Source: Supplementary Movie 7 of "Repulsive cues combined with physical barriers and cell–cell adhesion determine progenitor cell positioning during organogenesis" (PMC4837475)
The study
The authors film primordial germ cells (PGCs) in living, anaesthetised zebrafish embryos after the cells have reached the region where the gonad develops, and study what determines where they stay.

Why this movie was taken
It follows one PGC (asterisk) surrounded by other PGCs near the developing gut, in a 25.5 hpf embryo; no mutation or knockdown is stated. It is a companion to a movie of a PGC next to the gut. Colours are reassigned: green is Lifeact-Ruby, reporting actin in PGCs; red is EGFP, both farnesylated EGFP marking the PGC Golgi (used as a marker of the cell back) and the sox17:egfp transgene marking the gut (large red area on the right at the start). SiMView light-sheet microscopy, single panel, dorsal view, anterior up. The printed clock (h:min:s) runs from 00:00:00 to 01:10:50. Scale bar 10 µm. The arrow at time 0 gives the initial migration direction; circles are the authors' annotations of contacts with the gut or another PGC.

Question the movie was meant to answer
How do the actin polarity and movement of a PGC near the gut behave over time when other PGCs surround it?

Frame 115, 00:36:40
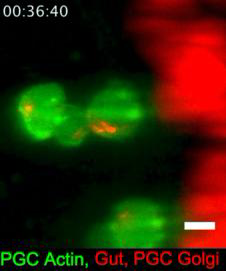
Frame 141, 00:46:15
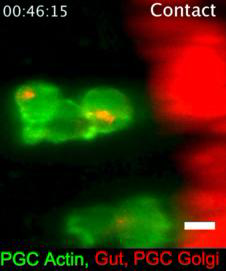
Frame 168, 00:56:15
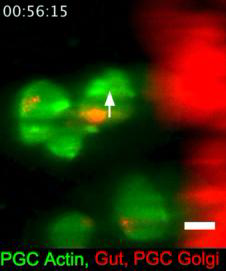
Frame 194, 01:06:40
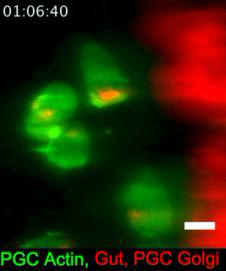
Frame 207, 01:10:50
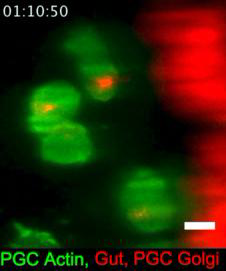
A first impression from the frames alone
A PGC that hardly travels may cycle actin between opposite sides. Seen: in the sampled frames strong Lifeact stands on the gut-facing edge at 56:15-57:05, near the Golgi on the opposite side at 59:35, as a gut-facing point at 01:02:05, along the far side at 01:04:35-01:06:40, and as a bright gut-facing focus at 01:08:45 that is gone by 01:10:50. The gut-facing episodes are about 5-7 minutes apart. Inference: the cell may be running a front-rear actin oscillator that is not coupled to movement, because it is jammed or adhered, rather than responding to each contact. Such an intrinsic rhythm could also produce the marked cell's front-rear alternations without any contact. There are only about three cycles, so the rhythm could be chance.

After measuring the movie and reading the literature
A crowded germ cell's actin switches sides irregularly
In the last 16 minutes of this movie one crowded zebrafish germ cell builds and loses an actin patch on its gut-facing side three times while its other side mostly does the opposite, but with no detectable rhythm and no clear link to touching its neighbour, which looks like the known making and losing of cell fronts.

What cannot be tested comes first: this is one cell, in projection, without a membrane reference, so the cause of its actin switches stays open. The one cause I could test, contact with the neighbouring germ cell (PGC), was not supported.

The switching itself is real. At full rate (25 s, freeze frames removed), a bright Lifeact patch stands on the gut-facing edge from 55:25 to 58:45, passes through a moment with both sides bright, and gives way to far-side cortex at 59:10-59:35. It returns at 60:00-62:05 as a pointed tip, gives way again until about 66:40, and returns at 68:20-70:25. That is three episodes in one cell. The two sides are anticorrelated (r = -0.57), and this survives centre errors, raw intensity and Golgi masking; whether it is specific to opposite sides depends on the centre chosen. Allowing for choosing the window, p is 0.011.

A clock is not supported. The late episodes are 4.0 and 8.1 min apart, whole-movie intervals run from 4 to 24 min, and no spectral peak exceeds correlated noise, though power is low. Before 55 min the brightest cortex was on the posterior or outer side in 112 of 132 time points, with occasional switches, and the sides were not anticorrelated. Nor is the cell static: relative to the gut its Golgi moved about 6.6 um in 15 min and its left edge about 2.7 um.

Contact gives a mixed result. One of three patches was lost on meeting the marked PGC. The first grew while touching and was lost as a gap opened; the third was lost with a gap present. Actin and closeness were positively correlated (r = 0.42), and the link from contact to later loss was weak (r = -0.31, p = 0.06) and absent while the patch was on.

I therefore infer aperiodic formation and loss of fronts in this cell, with no trigger assigned. Movie 6, the only other actin movie, shows one flip at the gut and no cycle; Movie 8 has no actin channel.

The paper reports continuous polarity rearrangement for the marked cell, slower escape in crowds, and protrusion collapse likened to contact inhibition. It does not describe this neighbour in the parts I read. PGCs are known to lose and regain polarity repeatedly and to place fronts at random without a cue, and gonadal PGCs are still polar at 24-26 hpf. What is new is one more cell with timing. Many cells in 3D with a membrane reference would be needed to find the cause.

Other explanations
1. Contact-triggered front collapse as the specific cause (a version of the best reading), about 25% that it explains most losses. For: the second patch is lost at 62:05-62:30 after its tip meets the marked cell (1 of 3 losses); a change in gut-side actin is weakly negative with contact (r = -0.31, circular-shift p = 0.06). Against: the first patch grew and lasted about 3 min with no dark gap and was lost as a gap opened at 58:45-59:10; the third was lost with a gap throughout; gut-side actin is positively correlated with closeness (r = +0.42); while the patch is on there is no relation (r = -0.04, n = 19). An earlier fixed-threshold gap looked more favourable but is cruder.
2. Intrinsic front-rear oscillator uncoupled from movement (the reader's idea), about 7%. For: antiphase in the last 16 min. Against: unequal intervals, no spectral peak; in the first 55 min the brightest cortex is on the posterior/outer side in 112 of 132 time points and gut-facing in 16, without antiphase; the cell moves. That earlier pole was not fixed: 13 switches counted within blocks.
3. Overlap or projection artefact, about 6%. For: the lower far side overlaps another PGC, and the 250-270 deg signal at 66-68 min is a cell-cell interface. Against: the far-side signal at 59:35 and 62:30-66:40 lies on the outer left edge of this cell; Golgi masking leaves the antiphase. Bleaching does not alternate; about 4% of perimeter samples saturate; light-sheet stripes are horizontal.

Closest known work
Nearest: PMC4837475 (opened, source): polarity rearrangement under crowding, described for the marked cell. Left as new: one more cell, with timing and an antiphase measure.
PMC8260996 (opened, review): PGCs alternate between polar and apolar phases, form an actin front at random positions without a cue, and at barriers keep actin opposite the contact as the new front; differs in stage and barrier (notochord).
PMC12967139 (opened): gonadal PGCs at 24-26 hpf have front-back Lifeact polarity, lost by 34-36 hpf; a ratio, not switching over time.
PMC7588466 (opened): PGC retrograde actin flow, and polarity change scored after contact with manipulated clones; no rhythm in the passages read.
PMC5010735 (opened): aperiodic run and tumble in zebrafish mesendoderm cells, exponential durations; other cell type.
PMC10110502 (opened; word search found no match for oscillation or alternation): PGC protrusion type by tissue.
PMC7380942 and PMC11259211 (abstracts only): Rho-GTPase oscillations at cell edges and Cdc42 oscillation in fission yeast; true oscillators in other cells.

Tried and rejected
Periodicity by autocorrelation and by spectrum against AR(1): nothing. The same measure finds the visible patches and the antiphase, but power for a rhythm in 16 min is low.
Contact as trigger: my first reading favoured it; the relative-threshold test in a check did not support it, and I lowered it.
A 'steady' earlier pole: narrowed to 112 of 132 time points with 13 switches within blocks.
Artefacts of centre, normalisation, Golgi bleed and freeze frames: rejected as the cause of left-right antiphase.
Posterior neighbour as in-movie comparison (1 cell): one SE episode near 60-61 min, one W/NW episode near 65-69 min, r = -0.22, no repeated cycle (includes an interface).
First drift estimate discarded because the crop held the static scale bar; redone.
Not run: perimeter comparison of isolated and travelling cells, and membrane normalisation; no suitable movie or channel.

